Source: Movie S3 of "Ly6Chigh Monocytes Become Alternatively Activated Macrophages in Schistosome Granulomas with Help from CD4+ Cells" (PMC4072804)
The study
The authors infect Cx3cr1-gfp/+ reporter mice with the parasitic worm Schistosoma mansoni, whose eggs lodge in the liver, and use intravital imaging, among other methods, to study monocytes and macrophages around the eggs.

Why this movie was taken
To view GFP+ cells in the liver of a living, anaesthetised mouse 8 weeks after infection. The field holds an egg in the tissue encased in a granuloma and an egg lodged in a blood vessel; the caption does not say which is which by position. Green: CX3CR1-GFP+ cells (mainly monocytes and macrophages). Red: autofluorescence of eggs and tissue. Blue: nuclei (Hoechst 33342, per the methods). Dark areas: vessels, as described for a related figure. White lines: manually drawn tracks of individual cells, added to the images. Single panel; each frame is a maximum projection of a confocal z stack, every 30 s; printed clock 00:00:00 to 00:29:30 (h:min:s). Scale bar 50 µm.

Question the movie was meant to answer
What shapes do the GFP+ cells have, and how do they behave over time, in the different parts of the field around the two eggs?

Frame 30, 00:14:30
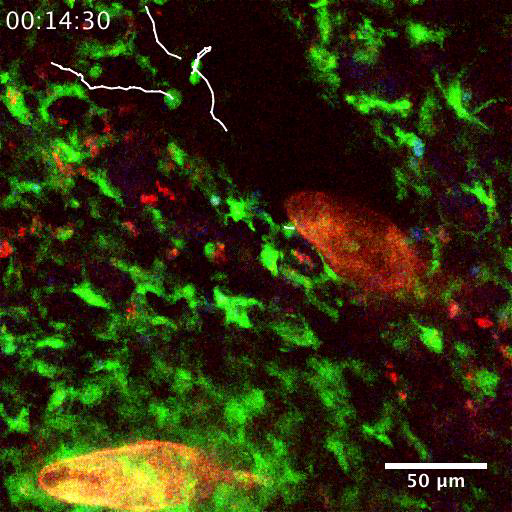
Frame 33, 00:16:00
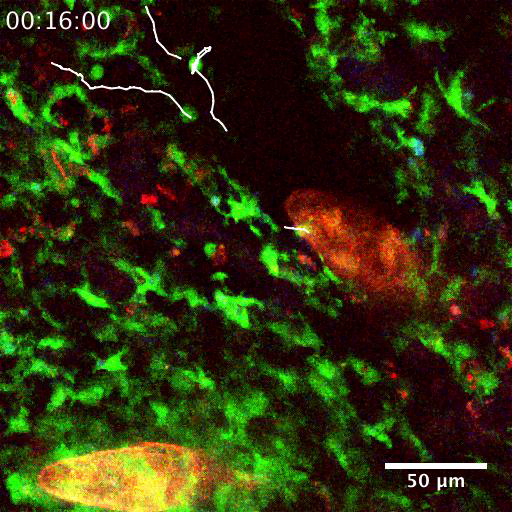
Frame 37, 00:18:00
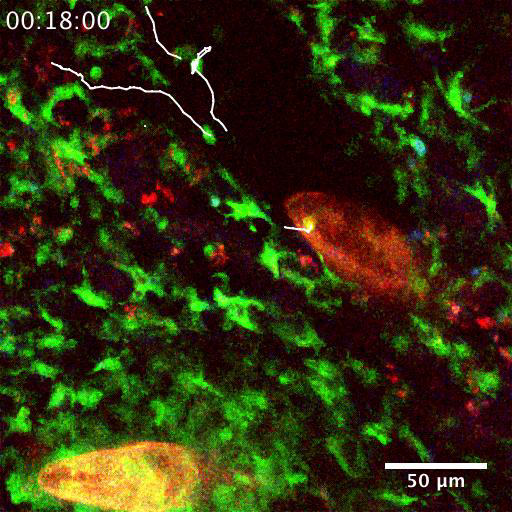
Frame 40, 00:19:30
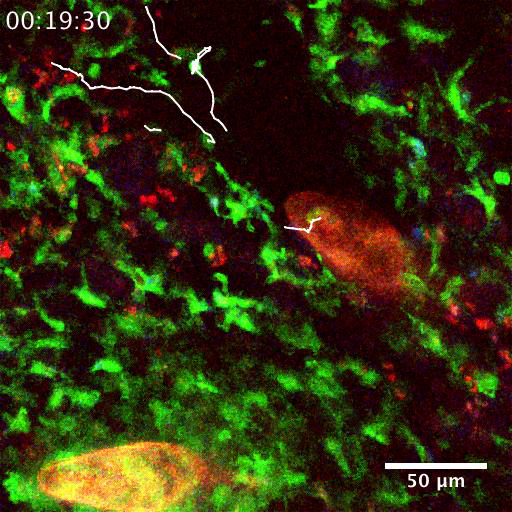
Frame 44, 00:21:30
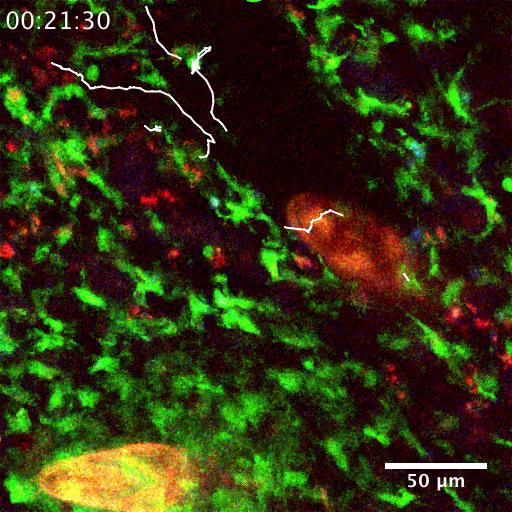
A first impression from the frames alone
Compact GFP+ cells reach the vessel-side egg from three sides and crawl over its outline with pauses and turns. Seen: one small cell approaches from the tissue side (14:30-16:00), stops for about 2 min, then makes a curved, turning path over the egg. A second compact cell appears at the opposite end from about 21:30 and moves about 10-13 µm inward. The long vessel-margin track ends at the lumen-facing tip at 29:30. No comparable compact mobile cell is resolved on the encased egg. Inference: monocytes may inspect a newly lodged egg as they patrol endothelium, a possible stage before a fixed macrophage layer forms. The egg could instead be covered by endothelium or simply offer a surface to crawl on. Only a few selected cells were tracked and contact is unproven in projection.

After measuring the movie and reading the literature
Monocytes crawl and pause across an exposed egg
In one film of a living mouse liver, two small immune cells crawl, pause and turn across the outline of a parasite egg stuck in a vessel, but a cell about 80 µm from that egg pauses for longer, and the authors already plotted these tracks.

Tests that would settle the claim, z position, a vessel label, and bead or dead-egg controls, cannot be run on this film. The one comparison that could be made went against a special egg response: a tracked cell at the lumen side about 82 µm from the egg makes an out-and-back loop and then stays put for about 15 min, longer than any resolved pause on the egg.

The cells themselves are real. Two tracked cells in this one movie move over the exposed egg's outline. The first appears at the left margin at frames 29-30, holds still for about 1.5-2 min, then crosses, turns and doubles back, 63 µm of path for a net 22 µm at 4.5 µm/min. The second leaves a fixed green patch at the other end from frame 44, moves about 10 µm and then stays; its later motion is near the apparent speed of stationary patches. Both are visible in green without the drawn lines. The third cell only touches the tip in the final frame. An untracked cell was also over the egg at frames 20-21, so visits start before frame 30. A refocus or shift at frames 46-47 (correlation 0.773) alters brightness, but cell 2 precedes it.

Contact remains unproven. The stack is at most 20 µm thick, so cell and egg are fairly close in depth, but projection cannot separate shell, covering endothelium or a neighbouring layer. No moving compact cell was resolved on the encased egg, whose bright green could hide one. In other movies, none of two exposed eggs shows a sustained crossing; S6 has one cell along the rim, S5 has fixed cells on the egg and crawlers nearby. The S4 encased egg shows none.

The best-supported account is ordinary intravascular patrolling that includes the egg or its covering among the surfaces crawled on, in a region where the authors measured more arrest overall. Inspection as a step toward a macrophage layer is neither shown nor excluded.

The paper already contains this. Figure 4C is this field with these tracks; Figures 4D-F quantify arrest near exposed eggs; the abstract states arrest around unencased eggs. Kidney studies show the same kind of retention, zebrafish show macrophages contacting eggs before granulomas, and endothelium covers live eggs in culture. What is left is the finer claim of crawling on the egg itself, from two cells in one movie. I score it low.

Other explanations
(1) Patrolling on endothelium beside or over the egg with no egg recognition: part of the main reading, about 60% as the reason for the crawl. For: similar pausing and turning off the egg, ordinary speed; endothelium crawls over live eggs in culture. Against: group arrest near exposed eggs is raised in the paper. (2) Active inspection of the shell before a macrophage layer forms: about 12%. For: doubling back of cell 1, stay of cell 2. Against: off-egg cell stays longer; no coating or lasting shape change seen. (3) Cells in a layer above or below the egg, overlapping only in projection: about 20%. For: maximum projection, cell 1 dims, refocus at 46-47. Against: stack <=20 µm, turns within the outline. (4) Hand-drawn tracks as artefact: <3% for the two cells, which are visible in raw green. (5) Selective tracking near the egg: likely contributes. Random egg-shaped placements match the on-egg track length in 2.8% but touch at least two tracks in 18%; tracks were hand picked, so neither shows preference. (6) Cell 2 is a piece of the fixed patch rather than an arrival: about 15%; it is a separate round body by frame 47.

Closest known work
Nearest: PMC4072804 (source paper, opened): same cells and tracks in Fig 4C, arrest near exposed eggs quantified; it does not separate on-egg from near-egg crawling, which is all that is left as new. PMC3898614 (opened, passages): Ly6Clow monocytes crawl on kidney capillary endothelium for 9 min on average and stay 2-3 times longer after a TLR7 signal; no egg. PMC7815046 (opened, passages): zebrafish macrophages contact mature eggs and build granulomas over days, beads recruit too, immature eggs do not; implanted eggs, not in a mammalian vessel. PMC8939816 (opened, passages): endothelial cells crawl over and encapsulate live eggs in culture; no monocytes tracked. PMC8485030 and PMC5742122: search listing only, reviews of patrolling.

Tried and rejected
Random placement of the egg outline over final tracks: not evidence of preference, tracks were hand picked. Nearest-peak tracking in a check was unreliable (cell 1 after frame 43, cell 2 from its start), so peaks of a check checked against hand-track ends were used. In a check the 'wall cell' and 'margin cell' seeds landed wrongly (the first followed the margin cell after about frame 31); those summary numbers are not used, and the arrested cell was measured from track growth and green signal in a check and seen in a check. The cross-movie detector gives isolated flags in S5 (frames 2, 54, 57, 60) and S6 (23, 24, 45); these were not followed up one by one and are not counted as visits. Literature search for monocytes crawling on helminth eggs in vessels found no other direct report, a limited search.

